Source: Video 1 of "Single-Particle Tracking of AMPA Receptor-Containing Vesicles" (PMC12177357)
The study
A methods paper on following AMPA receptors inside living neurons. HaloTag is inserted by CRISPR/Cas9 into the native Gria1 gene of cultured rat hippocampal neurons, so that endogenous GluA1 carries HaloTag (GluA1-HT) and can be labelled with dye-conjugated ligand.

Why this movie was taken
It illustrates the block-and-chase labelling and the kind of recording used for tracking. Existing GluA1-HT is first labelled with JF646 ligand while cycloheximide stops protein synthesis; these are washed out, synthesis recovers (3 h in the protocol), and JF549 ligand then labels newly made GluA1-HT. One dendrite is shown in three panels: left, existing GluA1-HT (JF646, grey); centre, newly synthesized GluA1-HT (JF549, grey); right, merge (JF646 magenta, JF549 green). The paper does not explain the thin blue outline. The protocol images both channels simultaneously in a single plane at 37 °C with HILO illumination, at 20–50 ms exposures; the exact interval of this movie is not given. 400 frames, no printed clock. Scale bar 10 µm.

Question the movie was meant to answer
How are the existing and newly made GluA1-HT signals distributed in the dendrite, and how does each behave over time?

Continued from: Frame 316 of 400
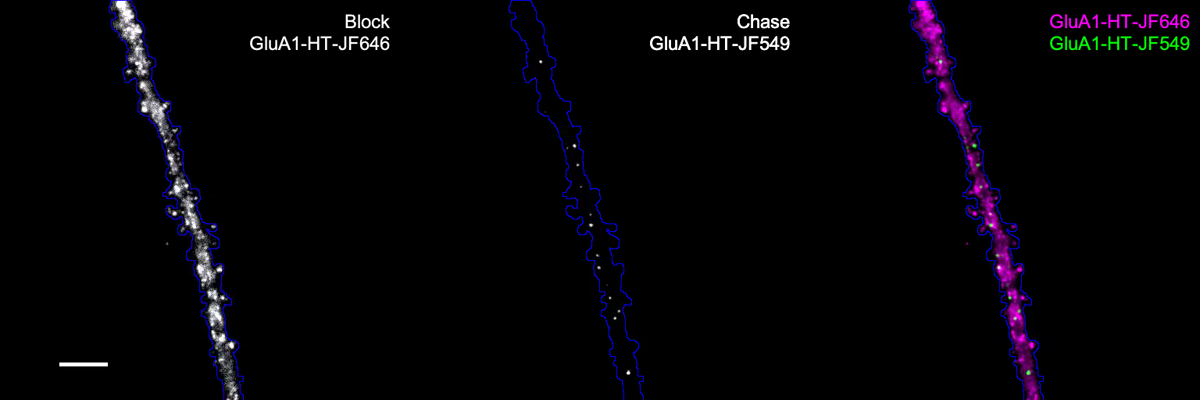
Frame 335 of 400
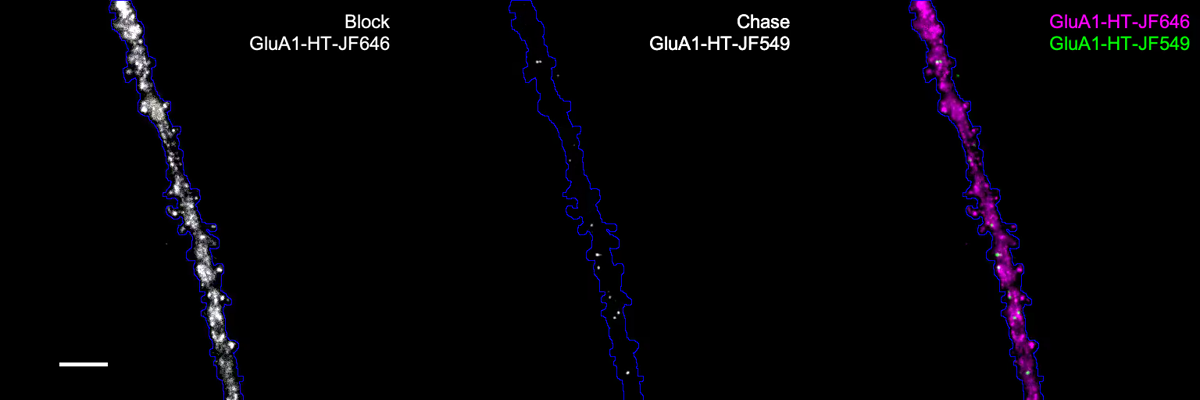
Newly made GluA1 arrives beside a resident punctum near the upper end. The long-travelling JF549 carrier creeps the last micrometre down the shaft until it lies against a spot that has not moved since the start, so the two appear as a close side-by-side pair. Resident and traveller differ in their behaviour although they are now within a resolution limit of each other. This suggests some compartments are anchored while others keep engaging motors in the same stretch of shaft.

In the thin shaft, the bright punctum weakens where it stands, and the site about 5 µm below it flares and fades likewise. Neither moves, so focus or bleaching explains this more simply than transport.

Late on, a JF549 punctum appears about 5 µm from the pair, just beyond the dendrite's lateral edge. There is no existing GluA1 beneath it, so it could lie in an unlabelled neighbouring process or on the glass, and it is not evidence of spine delivery.

Below the old midshaft site, the punctum ends weaker. The lower-shaft trio and the lower-end spot persist, suggesting tethering. Existing GluA1 remains in most spine heads, with those that dimmed earlier still weak.

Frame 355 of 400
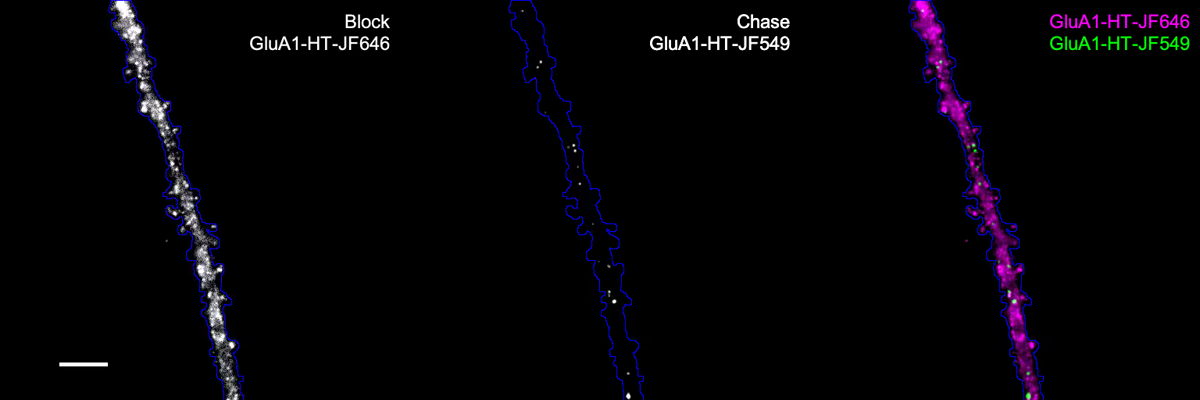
Newly made GluA1 shows its longest traceable journey ending as a new carrier enters. The upper JF549 traveller slips past the resident punctum, which stays behind, runs about 2–3 µm farther down and then vanishes between frames. Since entering near the upper end it has moved almost 18 µm in short runs and pauses, all in one direction apart from brief slips back. Its loss could be exit from focus, bleaching or exocytosis.

A bright punctum enters from dendrite beyond the lower edge and begins moving up the shaft. The lower-end spot is still present, so it is not the source. In the lower shaft, the close pair loses first its upper, then its lower member. A bright punctum appears suddenly about 3–4 µm up the shaft while the lower member is still there, so that one did not step across; the weaker spot nearby fades.

In the thin shaft, a second punctum moves up toward the main spot, making a close pair, and near the upper end a faint one moves down by about 1.5 µm. The punctum beyond the lateral edge disappears early. Puncta below the old midshaft site become weak or are lost. Existing GluA1 remains in most spine heads.

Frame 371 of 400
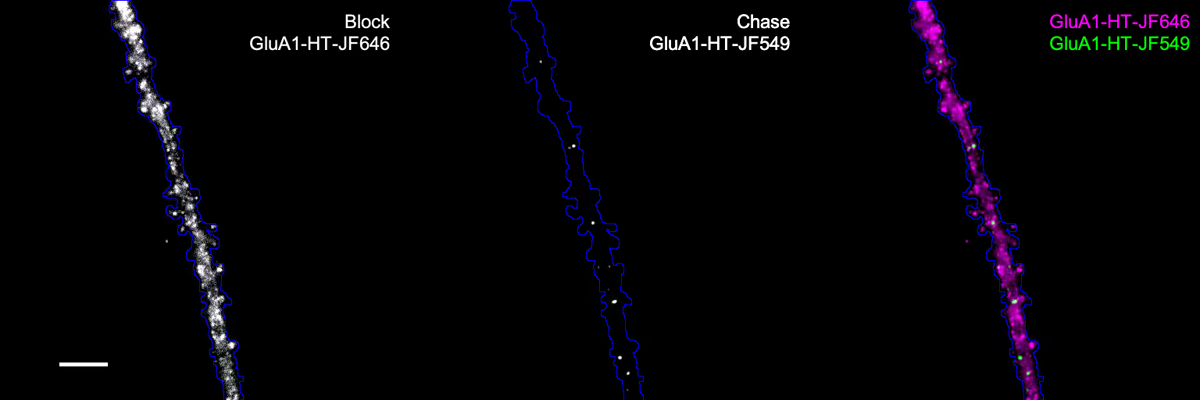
Newly made GluA1 travels inward from the lower edge of the imaged segment. The bright JF549 carrier that entered there moves up the shaft by about 1.5 µm, frame after frame, dimming as it goes. It has not left the field but is heading toward the persistent lower-end spot, at an average of roughly 0.1 µm per frame, slower than the runs seen near the upper end. A different punctum appears about 4 µm above the lower-end spot and stays still. Both existing spots are present at that time, so neither moved there.

In the thin shaft, the lower member of the close pair moves about 1 µm up the shaft and joins the upper one, leaving one bright spot with a weak companion. Their signals overlap, but fusion cannot be told from close approach.

Just below the old midshaft site, a JF549 punctum is bright early, missing in the middle of the interval, and bright again at the end at the same place. A single carrier moving in and out of focus fits as well as repeated use of one stop.

The brightest lower-shaft spot persists throughout, while a weaker spot above it fades. Existing GluA1 remains in most spine heads.

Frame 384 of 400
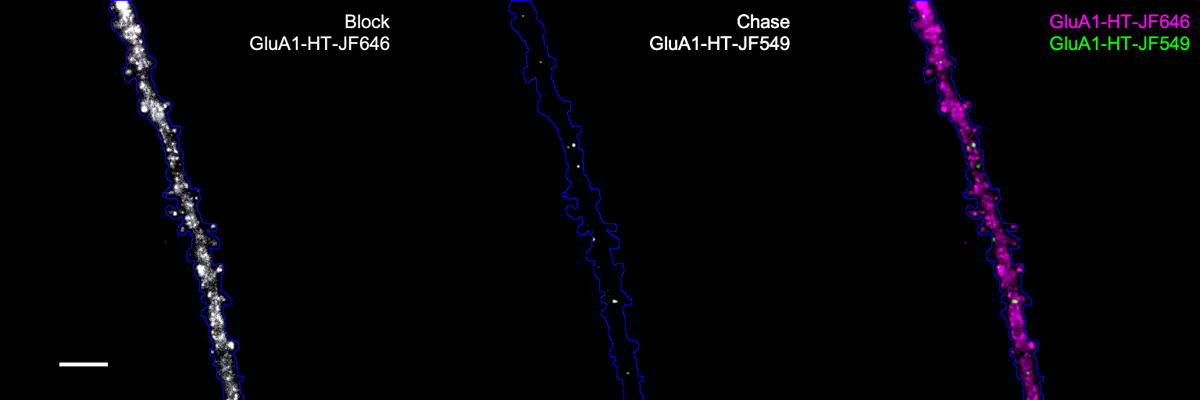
Newly made GluA1 continues up the shaft at the lower end while other puncta mostly wait. The JF549 carrier that entered from the lower edge, now weak, reaches a point about 3 µm below the lower-end spot and is then lost from view for a few frames. The stationary punctum above the lower-end spot disappears early without moving.

The punctum just below the old midshaft site is seen only faintly. At the very end one appears about 4 µm farther down, but it arrives suddenly and no path joins the two, so a step between them is only a guess.

In the thin shaft, the main punctum persists. A weak one about 9 µm below it is drifting slowly up the shaft, and one about 5 µm below lies at a site that has flickered in place before, so these are probably different carriers. Near the upper end, a faint punctum moves about 1 µm down the shaft.

The lower-end spot and brightest lower-shaft spot stay, probably tethered for now. Existing GluA1 keeps most spine heads, but small JF646 puncta now move down the thin shaft by a few micrometres. Older receptors therefore also ride in moving carriers, which the dense shaft signal usually hides.

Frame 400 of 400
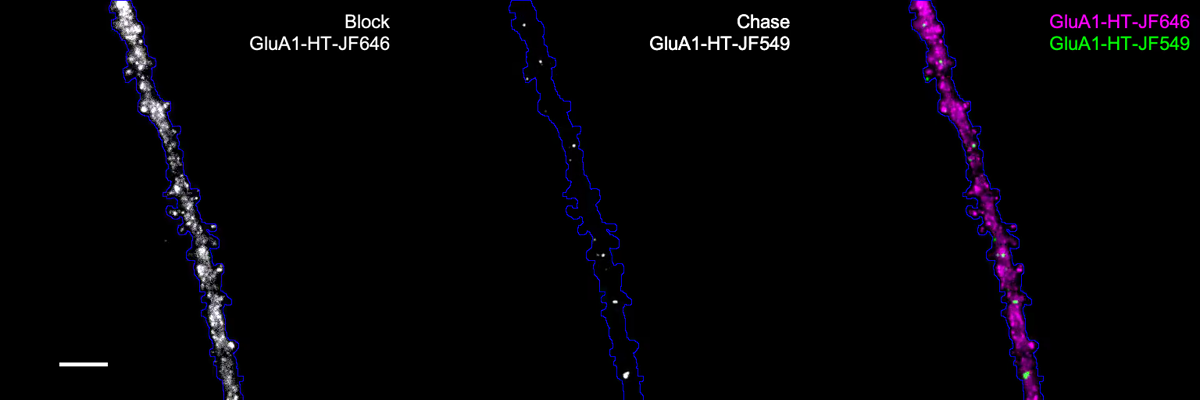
Newly made GluA1 gathers strongly at the lower-end stop because a carrier arrives there. The JF549 punctum that entered from beyond the lower edge reappears about 1.5 µm below the persistent spot, closes on it over about ten frames, and the two become one elongated, then compact body, the brightest in the segment. Apart from a few frames out of sight, the approach spans about 6 µm of shaft in 50 frames, so transport explains this accumulation. Whether the membranes fused cannot be seen.

Below the old midshaft site, the recently appeared punctum holds, and another comes up suddenly about 5 µm farther down. Near the upper end, a carrier moves about 2 µm down the shaft. In an outlined lateral protrusion there, on the side opposite the earlier punctum beyond the edge, JF549 appears suddenly and persists to the last frame. It lies about 1.5 µm from the head rich in existing GluA1, so synaptic capture is not shown.

In the thin shaft, a JF646 punctum runs about 5 µm down at roughly 0.35 µm per frame. Older receptors thus travel as well, although most of that pool stays in the shaft and spine heads. The movie contrasts a dense, largely stationary stock with sparse young cargo, part parked and part carried both ways along the shaft.

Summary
AMPA receptors carrying GluA1 are made in the secretory pathway, moved in vesicles and endosomes, and held at synapses. Frame 1 shows two age classes: abundant existing GluA1 (JF646) in the shaft and spine heads, and about twenty puncta of newly made GluA1 (JF549), mostly in the shaft. Many young puncta are parked; one near the upper end stays at a single place for all 400 frames. Others make directed runs in both directions. One carrier approaches the midshaft cluster from above, and a punctum continues below it, together almost 20 µm (frames 12–159). Another moves almost 18 µm down from the upper end in runs and pauses, passing a resident punctum (frames 155–351). A third enters at the lower edge and moves up about 6 µm to join a persistent spot (frames 350–400). Fast phases reach about 0.3–0.4 µm per frame; with no clock, this cannot become a speed. Earlier work with this labelling found that nocodazole sharply reduces such active transport (PMC11326776), so microtubule motors are likely, though unseen here. Young puncta fall to about ten by frame 400 and total JF549 signal to roughly a third, while JF646 falls only about a tenth. Many losses happen in place, so bleaching or defocus must contribute.

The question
The movie answers distribution clearly and behaviour largely. Existing GluA1 fills the shaft and marks spine heads, whereas new GluA1 is sparse, punctate and mainly within the shaft. Followed through every frame, some new puncta trace continuous runs of 2–18 µm with pauses and occasional reversals; others only flicker or fade at fixed sites. Existing GluA1 is stable as a pattern but not inert. Small JF646 puncta run several micrometres down the shaft (frames 97–107, 131–140, 373–400), one spine head loses nearly all its JF646 between about frames 200 and 280, and two others fall to about half. The dense JF646 signal hides most small carriers, so the contrast between old and young pools is partly one of visibility. Fusion, exocytosis and true speeds remain unresolved.

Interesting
1. Residents and travellers share the same shaft. A carrier slips past the fixed upper punctum (frames 335–351), and another runs alongside the midshaft cluster (frames 60–85). The midshaft cluster is mainly a long-lived resident that loses brightness in place, apart from passing or briefly added puncta. Passing is fairly sure for the first and likely for the second. Tethering to actin or to another organelle could hold residents; test with endosome, ER and actin markers and drugs against each filament.

2. Young GluA1 overlies a spine only intermittently. One head carries JF549 in frames 1–8, then from frame 115 with gaps until frame 193. The punctum at frames 330–340 lies outside the labelled dendrite, and that at frames 391–400 is beside, not on, a bright head. This could mean passing endosomes, brief capture or bleaching. Confidence is low to moderate. Test with surface-only ligand, a spine membrane marker and fast volumetric imaging.

3. The final lower-end cluster forms by a visible arrival. Convergence is clear, fusion uncertain. Test with endosome markers, two-colour pulse labelling and correlative electron microscopy.

